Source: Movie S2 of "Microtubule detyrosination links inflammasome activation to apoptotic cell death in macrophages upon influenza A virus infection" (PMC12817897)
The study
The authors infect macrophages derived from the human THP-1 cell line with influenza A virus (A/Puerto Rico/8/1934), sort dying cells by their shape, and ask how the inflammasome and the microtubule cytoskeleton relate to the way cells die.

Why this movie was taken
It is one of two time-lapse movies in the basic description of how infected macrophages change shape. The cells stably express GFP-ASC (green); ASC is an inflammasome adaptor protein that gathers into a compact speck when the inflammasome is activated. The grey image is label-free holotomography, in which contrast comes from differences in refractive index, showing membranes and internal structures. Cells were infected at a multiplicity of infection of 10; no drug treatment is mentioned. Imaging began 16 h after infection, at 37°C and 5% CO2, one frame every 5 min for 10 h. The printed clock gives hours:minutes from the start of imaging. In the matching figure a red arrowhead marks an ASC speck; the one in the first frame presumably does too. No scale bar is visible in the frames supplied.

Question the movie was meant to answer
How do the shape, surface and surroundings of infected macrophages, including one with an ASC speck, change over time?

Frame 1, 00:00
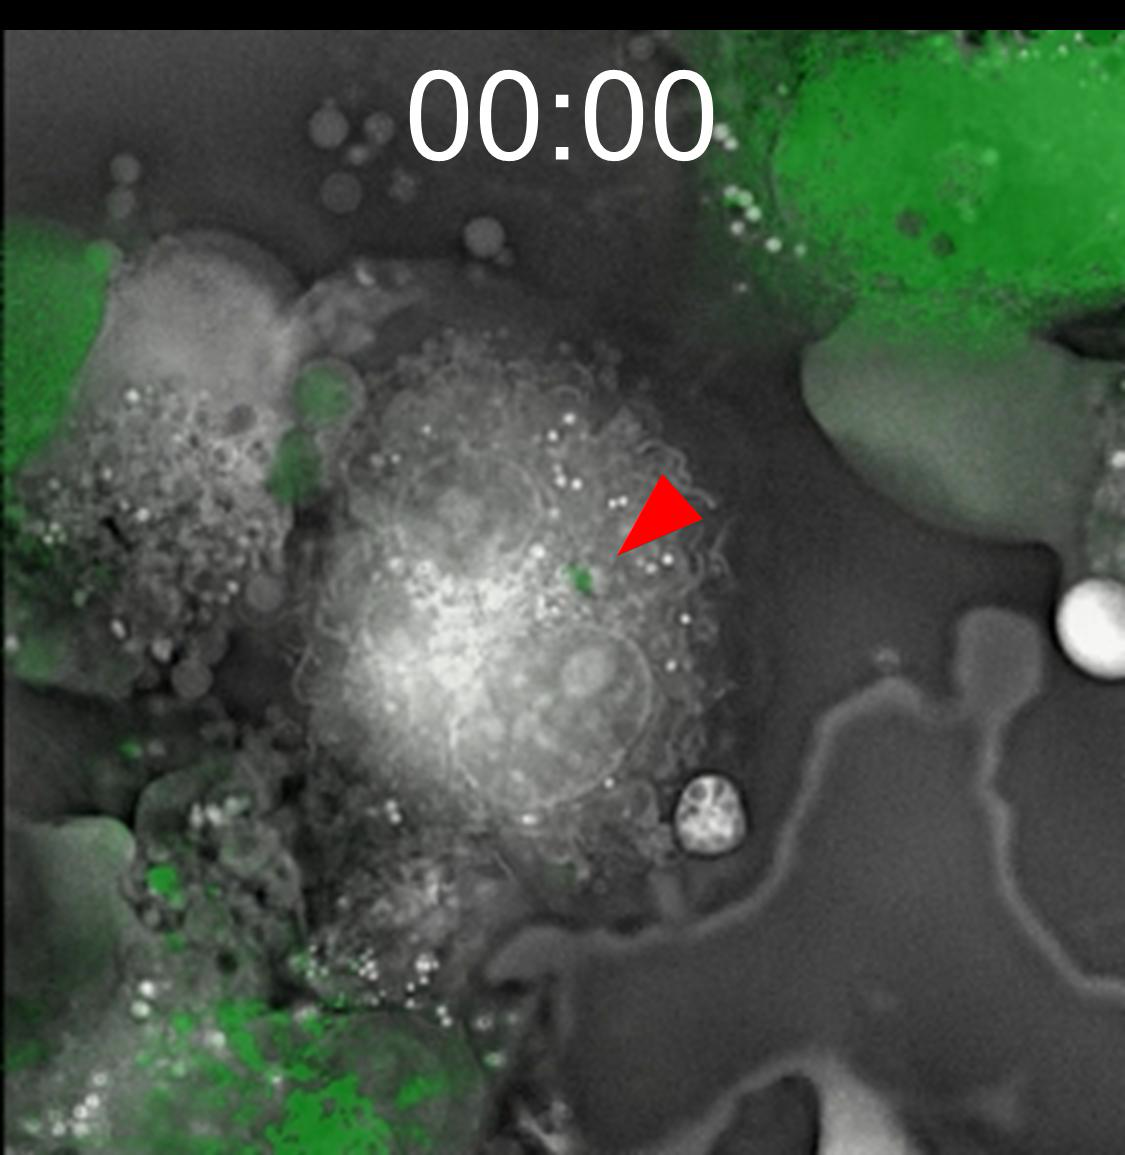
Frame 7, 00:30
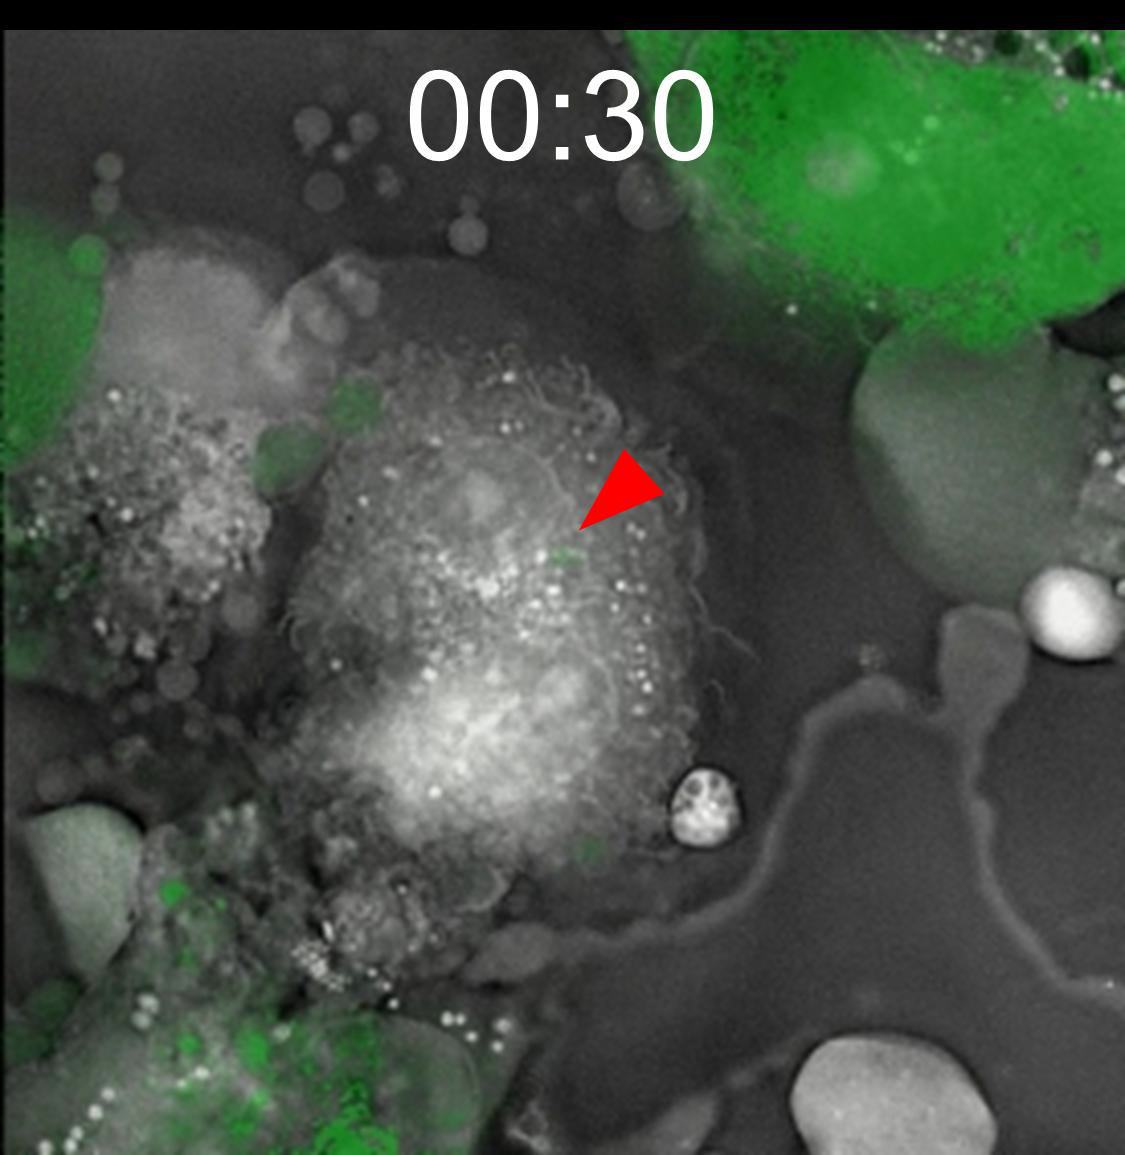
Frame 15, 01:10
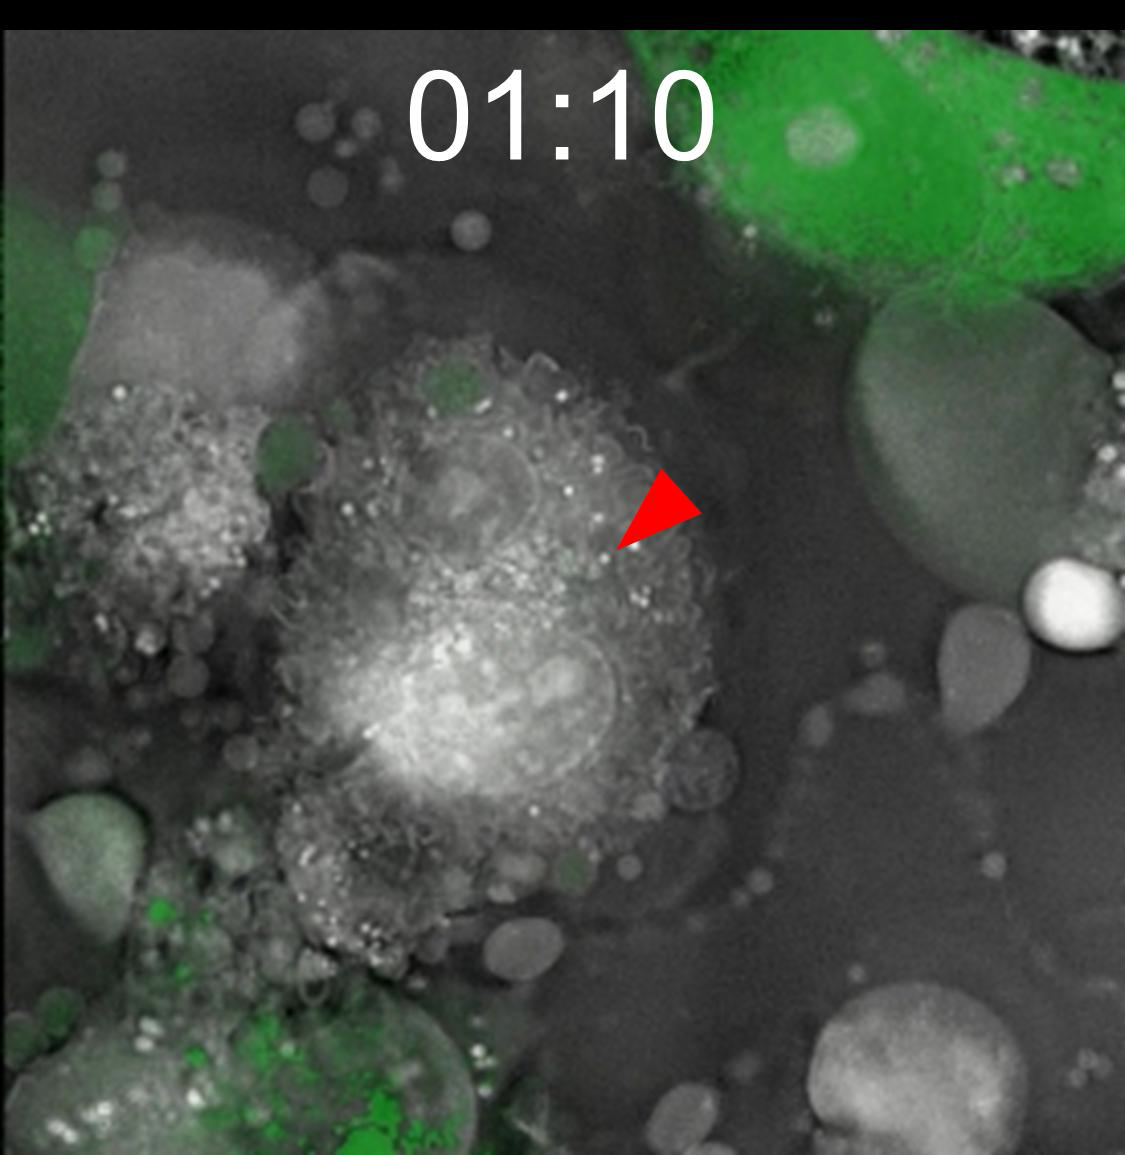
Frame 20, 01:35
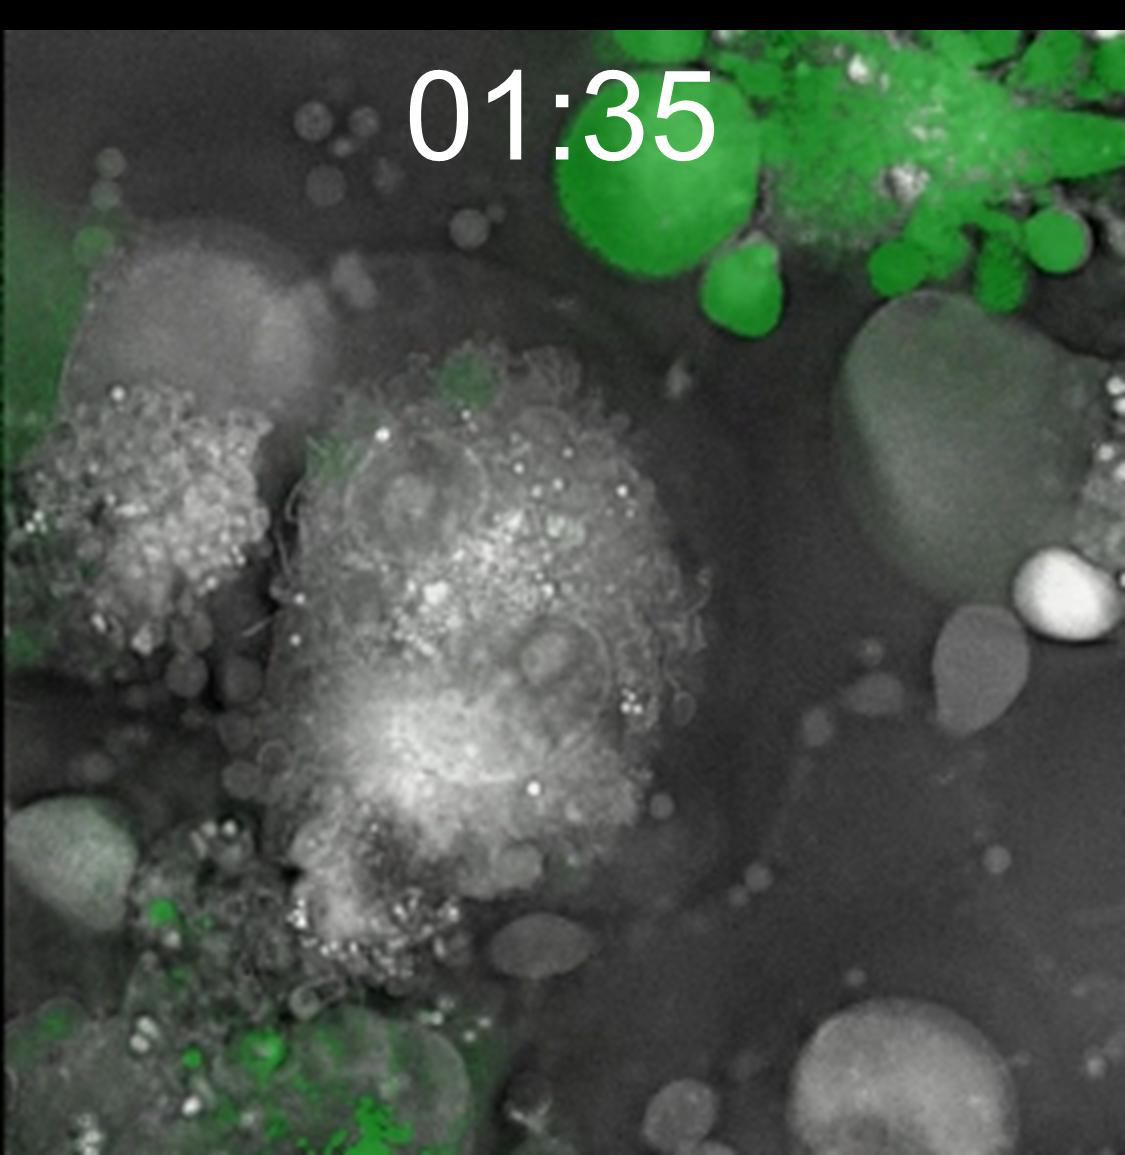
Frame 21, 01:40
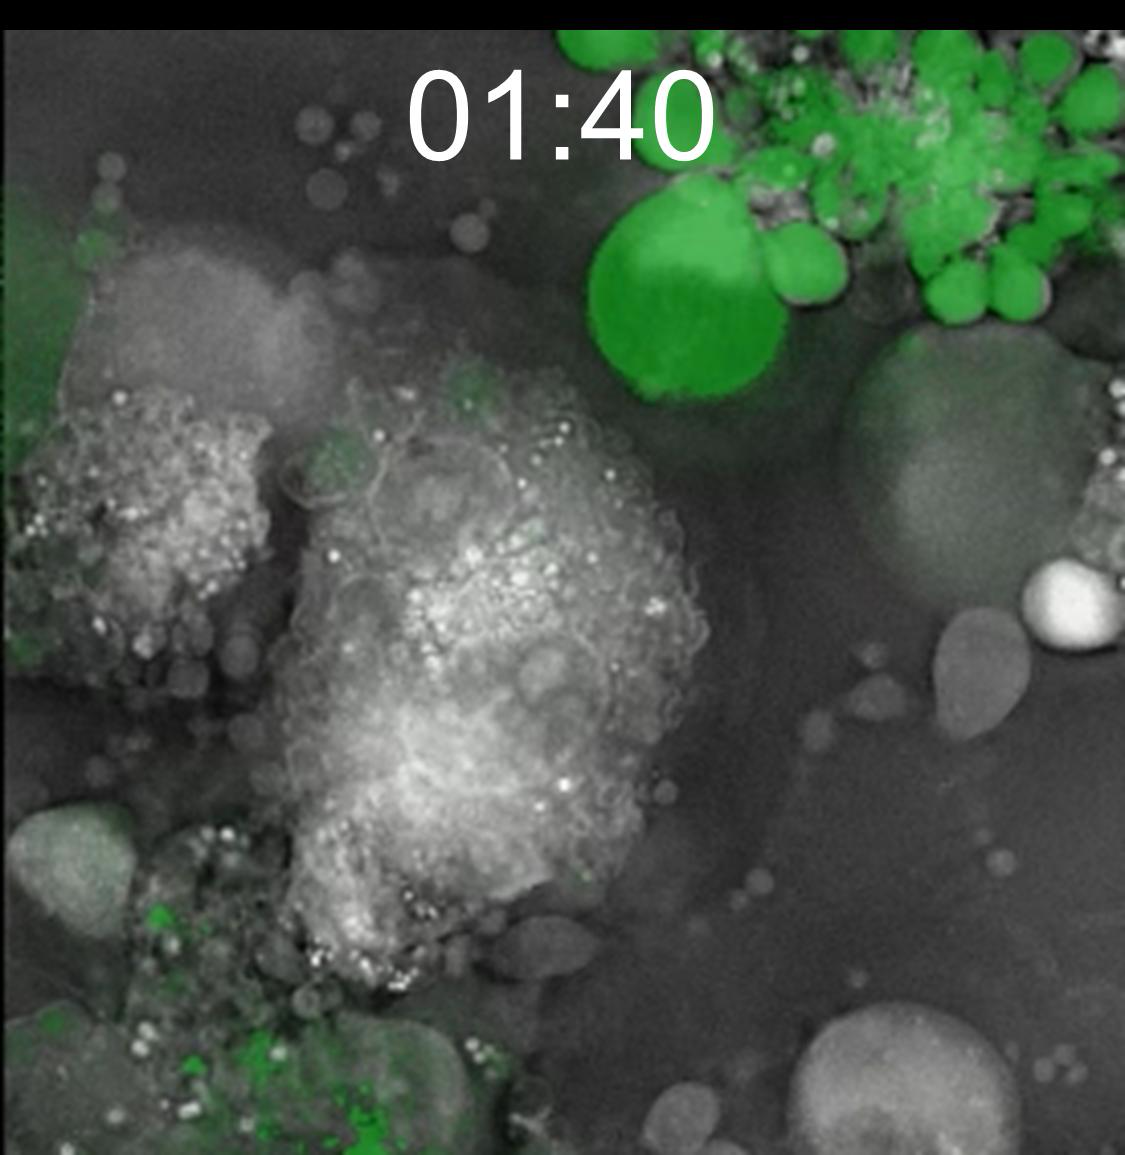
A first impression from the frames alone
The ASC speck fades inside a cell that is still spread, and its last trace sits on a small rounded body. Frames: the speck dims over about 90 minutes, faster than ASC-carrying vesicles nearby. At about 01:25 the residual signal overlaps a small round structure among sharp organelles, and no clear speck is seen later. The cell keeps its nuclei and rippling margin for hours. Knowledge: specks are usually very stable, although autophagic removal of inflammasomes has been described. Inference: the macrophage may enclose and degrade the speck, or the speck may have been taken up from a dead neighbour and digested. Either would separate this speck from the later death. Focus and bleaching remain alternatives.

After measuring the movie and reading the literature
Inflammasome speck fades hours before its cell dies
In one flu-infected macrophage the bright inflammasome speck loses most of its visible fluorescence within about 90 minutes, more than other green objects in the same frames lose, and its faint remainder sits on a small round body more than four hours before the cell dies.

What is missing comes first. Deciding whether the speck is digested needs GFP z-stacks, an acid-stable tag and lysosome or autophagosome markers; deciding whose speck it was needs mixed two-colour cells. None can be done on these files, so cause and origin are untested.

What is seen is that the marked ASC speck, 1 of 1 in a living cell here, does not last. Its signal falls to 16% by frames 17-19 and 6% by frames 20-24, an apparent half-life near 30 minutes. The macrophage keeps its nuclei and ruffling edge and dies only at about 06:00-06:15.

Bleaching alone does not explain it. Six other green signals in the same frames keep between about 60% and all of their strength at frames 17-19, and about 53% or more at frames 20-24. In Movie S1 the core of a speck in a lysed cell does not fade over more than two hours, although a wider halo does.

Movement out of the displayed plane is the serious rival. The fall is uneven, and in some frames a wider circle holds 44-65% more signal, so blur is real. A green vesicle in the same cell later falls to 30% and recovers. Against this, the wide-circle signal also falls to 14% and then 7%, and no clear speck returns, although a very dim one would be missed.

The last clear trace lies on a round body about a micron wide, sharp in the refractive-index image. It is clear in 2 frames, probable in 4 and uncertain in 2 of the 24 examined. That a membrane encloses it is inferred.

I favour loss of GFP in a degradative body, at about one in two. GFP may be quenched before any protein is destroyed. The speck may be the cell's own, or eaten: green debris surrounds the cell, and macrophages are known to engulf such specks.

The paper arrows the speck in the intact cell and uses the movie to show that ASC-positive cells can form beaded protrusions. In the passages I read it does not mention the fading. This weakens the one example, not the general claim: Fig 4E shows another apoptotic cell with its speck.

The nearest paper already reports finite speck lifetimes in THP-1 ASC-GFP cells, medians 2-4.5 hours. What is left as new is one fading curve at 5-minute steps in an infected cell, and the body beneath the last trace. It is a new case of a known kind, and says nothing yet about how clearance relates to the way the cell dies.

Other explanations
1. Axial movement or focus (about 28%). For: frame-to-frame jumps; extra signal in the wide circle in frames 3, 5, 13, 19; vesicle B dips to 30% and recovers; Methods passages read do not say slice or projection. Against: wide-circle signal still falls to 14% then 7%; round body sharp at frames 18-19 with weak GFP; trend lasts over an hour; no clear speck returns, within the detector's limit.
2. Disassembly in the cytosol or shedding of ASC (about 15%). For: finite speck lifetimes in the same reporter line. Against: no visible rise in diffuse GFP (median excess 2.5 at frames 1, 10, 20), but a small rise would be missed.
3. Bleaching as main cause (about 4%). Comparison signals keep about 53-100% to frames 20-24; bleaching may still add up to about a twofold loss. Against: the initially brighter speck falls below vesicle B by frame 10 (peaks 77 to 17 against 41 to 35), which one bleaching factor plus a display offset cannot produce.
4. Compression or overlay as main cause (about 3%). Blocky colour limits frames 20 onward; blending alters the grey image under bright GFP in frames 1-3.
5. Not a true ASC speck but an engulfed GFP-rich fragment: not excluded; irregular shape in frames 5-7. This would share the favoured mechanism.

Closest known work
Nearest: PMC13139490 (opened): ASC-GFP specks tracked for 24 h in THP-1 cells have finite lifetimes, median 2.0 h (ATP), 4.5 h (MSU), 4.0 h (nigericin). Same: cell line, reporter type, specks vanishing in hours. Left as new: a 5-min fading curve for one speck in an influenza-infected cell, with same-frame comparisons and a label-free view of a round body under the last trace. It uses hourly frames and threshold loss, names focus and faintness as causes of false short lifetimes, and only discusses GFP quenching and autophagy.
PMC8410019 (opened): purified GFP-ASC specks from THP-1 macrophages are engulfed by about 65% of mouse airway macrophages through Arf6. No time-lapse of fading in passages read.
PMC12018378 (opened): p62 and autophagy restrict inflammasomes in Salmonella-infected macrophages; cites Shi et al. 2012. Passages read do not follow one speck over time.
PMC9174887 (opened): nanobodies disassemble specks; reviews phagocyte uptake.
PMC8729885 (opened): uptake of ASC-amyloid composites by microglia, with slowed degradation.
PMC10328535 (opened): cells that died after speck formation are taken up by macrophages in zebrafish.
Unread leads: Kuri 2017 (I recall speck digestion by macrophages) and Franklin 2014; the ids tried were not available.

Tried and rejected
Automatic tracking lost the speck after frame 19 and later locked onto the green vesicle; hand-checked positions were used to frame 24. The image-sharpness fall at frame 16 came from the red arrow vanishing; an arrow-free area stayed at 1.07-1.26, which argues against global defocus but not against movement of the speck itself. The dark hole under GFP in frames 1-3 was rejected as a vacuole (overlay blending). Diffuse GFP as a test of origin was rejected. Green tint in the bright dead body at frames 81-100 was not counted as a returning speck, but it was not measured. Withdrawn from my first version: that the wider circle recovers nothing, that comparisons keep at least two thirds, and the suggestion that clearance could favour the type of death. The last search was refused, so the literature check is incomplete.

